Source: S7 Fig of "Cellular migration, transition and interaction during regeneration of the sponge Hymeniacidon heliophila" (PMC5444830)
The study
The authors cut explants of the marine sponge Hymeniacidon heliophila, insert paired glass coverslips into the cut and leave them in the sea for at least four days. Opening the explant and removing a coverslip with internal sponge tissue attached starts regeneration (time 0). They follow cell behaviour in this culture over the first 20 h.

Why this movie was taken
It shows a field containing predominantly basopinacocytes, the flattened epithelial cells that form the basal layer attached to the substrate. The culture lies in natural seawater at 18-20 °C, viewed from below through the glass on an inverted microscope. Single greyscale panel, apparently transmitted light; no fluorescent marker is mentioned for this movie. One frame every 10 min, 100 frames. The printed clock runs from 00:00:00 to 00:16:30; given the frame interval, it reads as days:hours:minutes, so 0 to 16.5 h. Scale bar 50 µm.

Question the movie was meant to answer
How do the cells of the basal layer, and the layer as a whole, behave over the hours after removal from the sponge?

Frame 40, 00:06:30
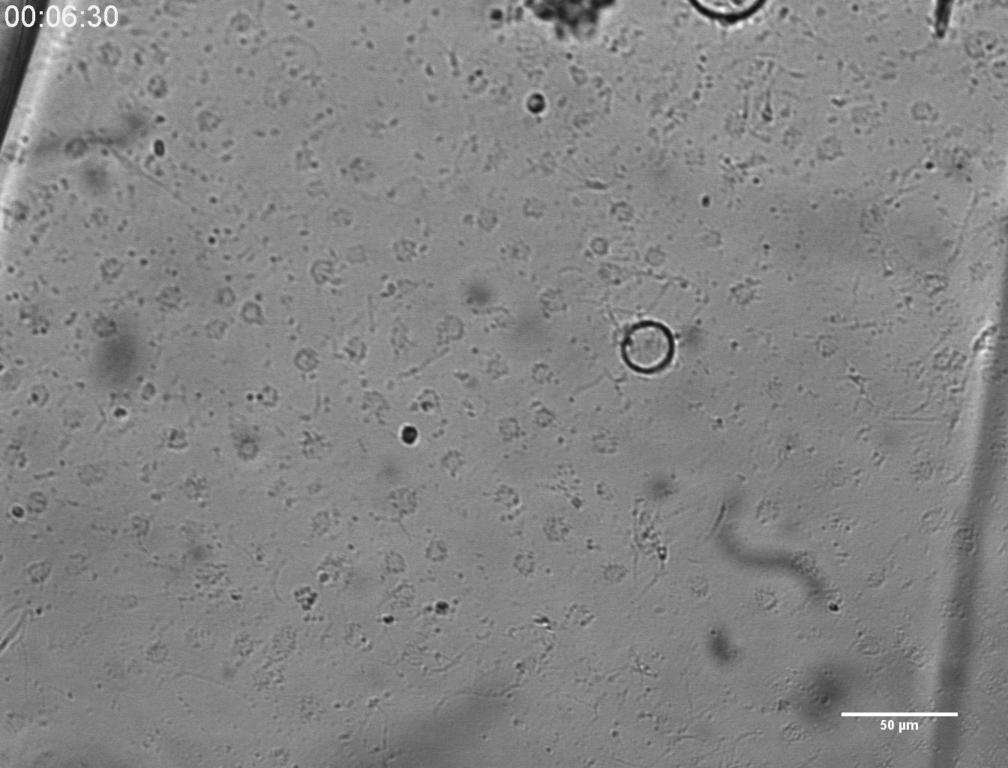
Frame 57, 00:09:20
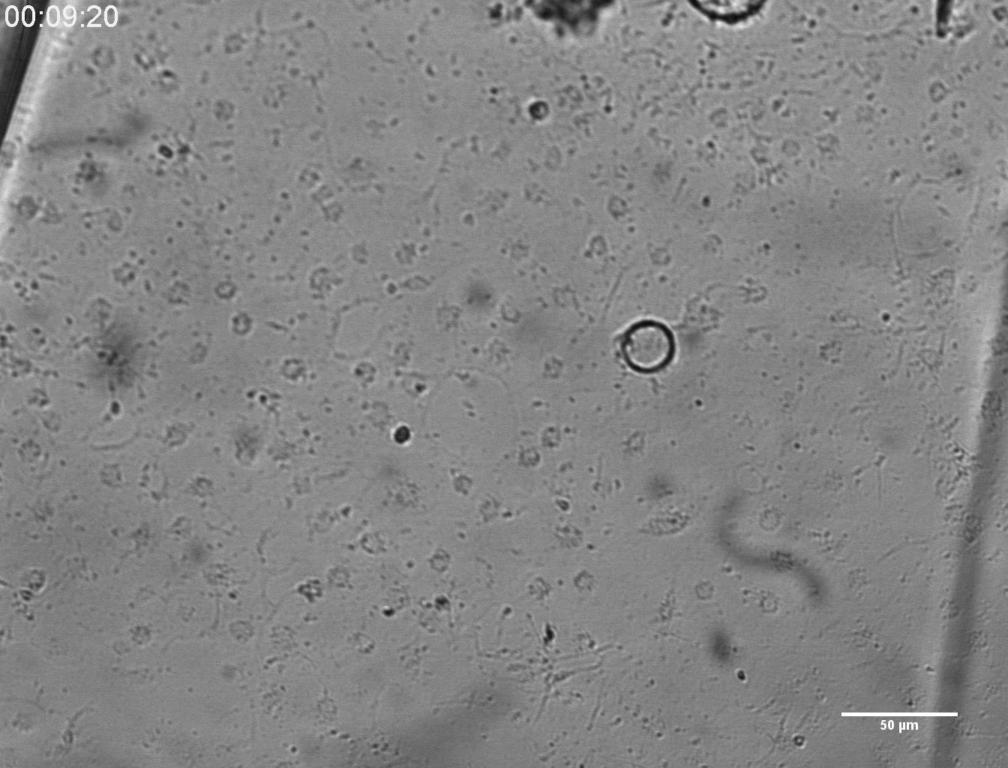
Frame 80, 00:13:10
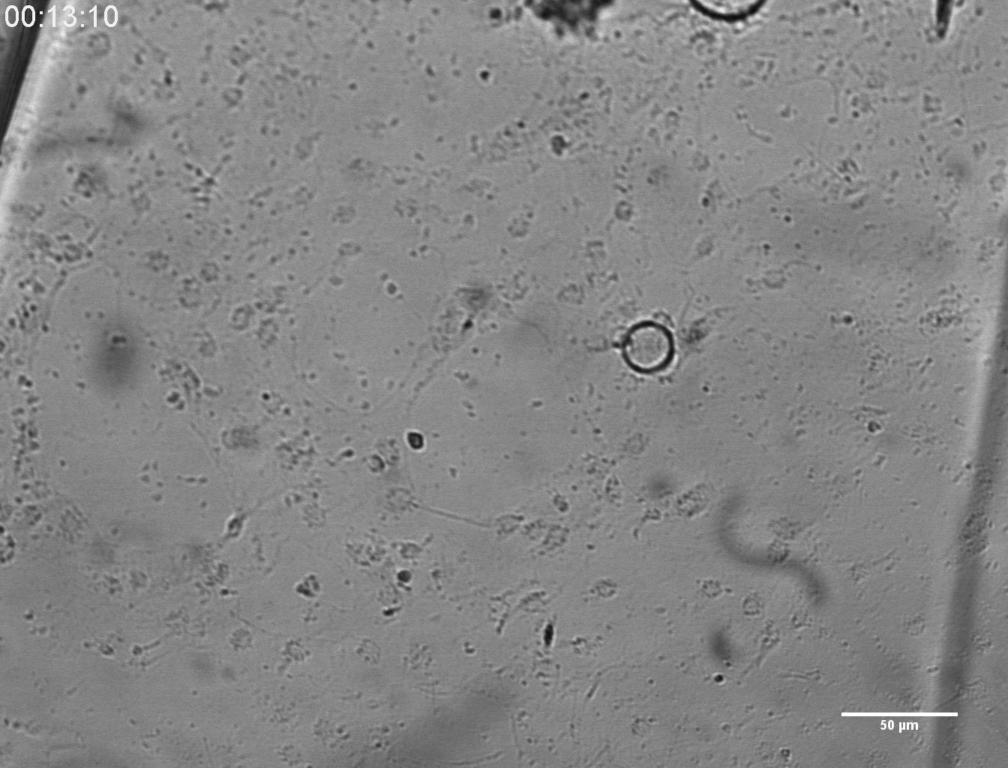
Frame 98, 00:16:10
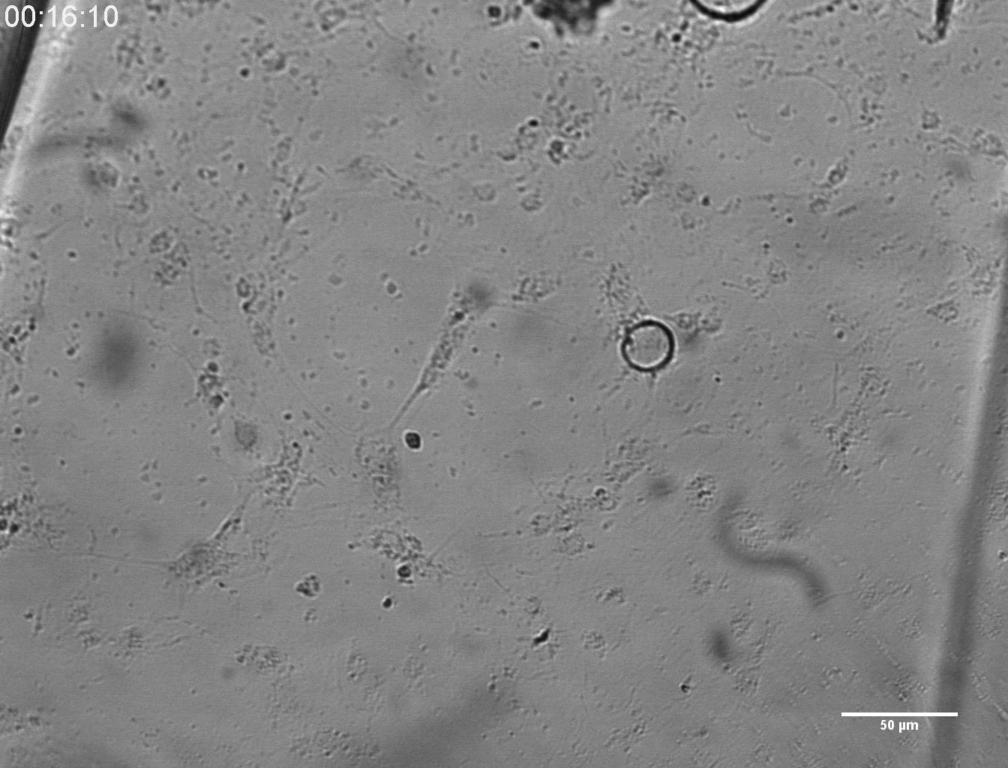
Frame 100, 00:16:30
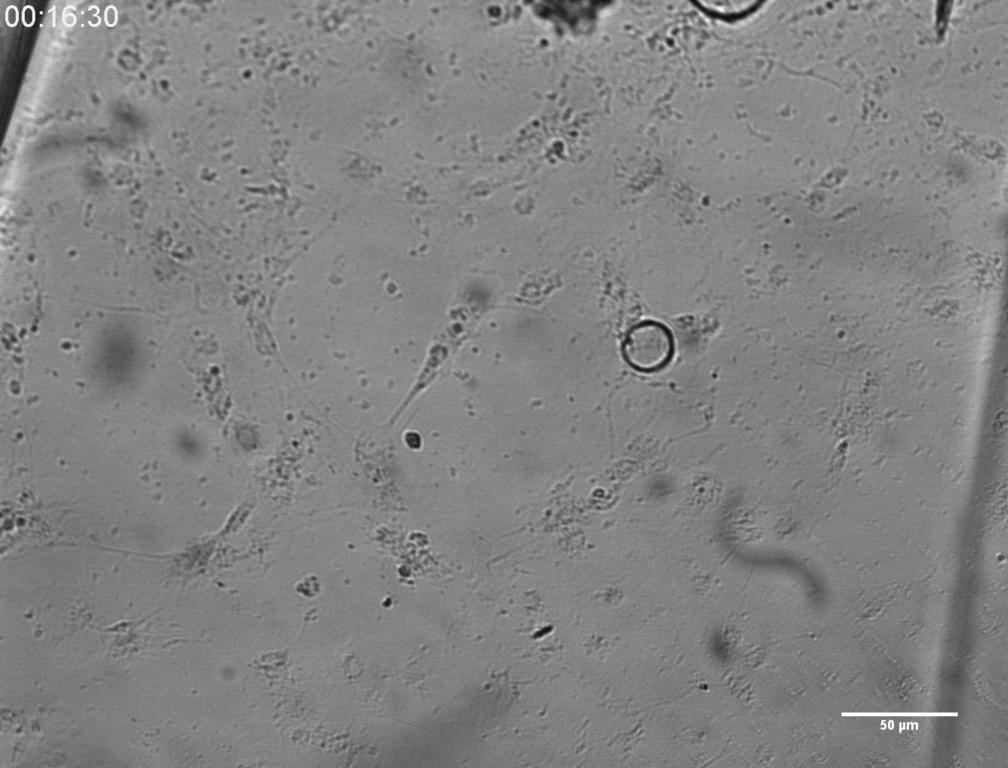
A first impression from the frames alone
The sheet opens at several interior points after a lag of more than 7 h, like a film breaking up. Seen: the layer shows no obvious gap for about 7.5 h, then smooth-edged clear areas appear at separate interior sites within about three hours. They enlarge and leave nodes and cords, while rosettes in the lower part near the right-hand spicule stay scattered. No single wound front sweeps through the field. Inference: this resembles dewetting of a contractile cell film, in which cohesion and tension finally exceed adhesion to the glass at weak points. The long lag suggests a slow change in adhesion, contractility or matrix. Gradual stress from imaging, warming or low oxygen could give the same delay.

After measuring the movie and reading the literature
Sponge base layer opens holes at separate spots
In one movie, the flat cell layer on the glass under a cut sponge opens at least four separate, widening holes after about eight hours. The authors already show this, and two of six followed bare-looking patches appeared earlier, one of which closed.

The mechanism cannot be tested here: no movie measures force, adhesion or myosin, and no unimaged control exists. The long common lag is also contradicted by 2 of the 6 gap sites scored.

What is seen is that the basal layer opens at separate interior places. Four of six scored gaps appear inside the field and enlarge. Two lie near the sphere and appear at about 7.7-9 h, one on the left at about 9-10 h, and one at upper right near 10.3 h. Exact onset depends on threshold. Rosettes leave while debris stays fixed, which argues against drift or defocus. End radii are 28-44 µm, and all four slow as they grow. They begin as isolated discs, so one tear from outside does not explain these four. Nodes and cords remain between them.

Two sites differ. A nucleus-free area at the top is as still as a mature gap at 13 of 13 sampled frames from frame 9, and its debris matches the late pattern from frame 6. It may be glass or a very thin film, and its segmentation is unsteady. Beside the right spicule, a gap is edged by 5.3-6.2 h, shrinks from about 9 h and is gone by about 12.2 h. That closure rests on viewing; stillness supports it weakly, and debris correlation does not fall after closure.

By eye, clear areas with clustering also appear in S8 and S3, 2 of 5 movies opened. S10 cannot serve as a negative control.

The most economical reading is local retraction and clustering during the tissue contraction that the authors describe. Active dewetting is one form of it: rounded rims, separate sites, cords and slowing growth fit, but one gap fits linear growth better, and cells leaving after epithelial-mesenchymal transition predict much the same. Imaging stress, temperature or oxygen could set the time.

The source paper already shows the central observation. Fig 11A-E, from this movie, outlines gaps from 10 to 16 h, and its legend describes their progressive increase. It does not mark the early patch or the closing gap. The nearest result outside sponges is smooth muscle sheets on glass, where holes precede clusters and are modelled as fracture then active dewetting (PMC10008632).

The finding is real for four gaps but published, with a partly wrong lag and an untested mechanism. What remains is a weak lead on different gap fates in one field.

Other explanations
1. Cells leave by active rearrangement after EMT, with gaps as a by-product (about 25%; the authors' wording, overlapping the main reading). For: elongated cells and clusters. Against: smooth rounded rims suggest a coherent edge. Not separated by any test here.
2. Gradual stress from imaging, warming or low oxygen sets the timing (about 20% as a contributor). For: no unimaged control. Against: cells stay motile to the end; Top predates the lag. Not excluded.
3. One tear entering from outside (under 5% for A1, A2, L and D, which begin as isolated discs). Not excluded for Top or the right-edge region.
4. Focus, drift or display artefact (under 3% for the 4 growing gaps): debris stays sharp and fixed while rosettes leave.
5. Still areas are very thin cells and not gaps (about 10% for the growing gaps, about 30% for Top). Growing gaps exceed the 20-40 µm cell diameter in the paper.
6. Local objects start a gap (possible for L, near a defocused object, and R, beside the spicule; no such object seen at A1 or A2).

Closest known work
Nearest: PMC5444830 (source; text passages read, Fig 11 opened): the same movie with the same growing gaps. Left as new: timing and rates for 4 gaps, an early persistent patch, and one closing gap unmarked in the figure.
PMC10008632 (opened at matching passages): smooth muscle sheets on glass form holes, then clusters, modelled as viscoelastic fracture followed by active dewetting. Same: delayed holes and clustering. Differs: mammalian, faster, with physical modelling.
PMC13469578 (opened at matching passages): simulated monolayers with healing or persistent holes, depending on friction and activity. Same: both fates. Differs: simulation, no holes at high friction, no sponge.
PMC11525174 (abstract only): rupture of stretched monolayers.

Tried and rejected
Texture maps showed gaps late and noisily. Stillness tracking was unstable for R, Top and the defocused lower-left corner. First growth fits had false early onsets and were replaced; one repeat returned no output. Automatic rosette counts picked up debris and were not used, so cell loss, density before opening and outward displacement are unmeasured. S10 failed as a negative control because added cells hide the base.

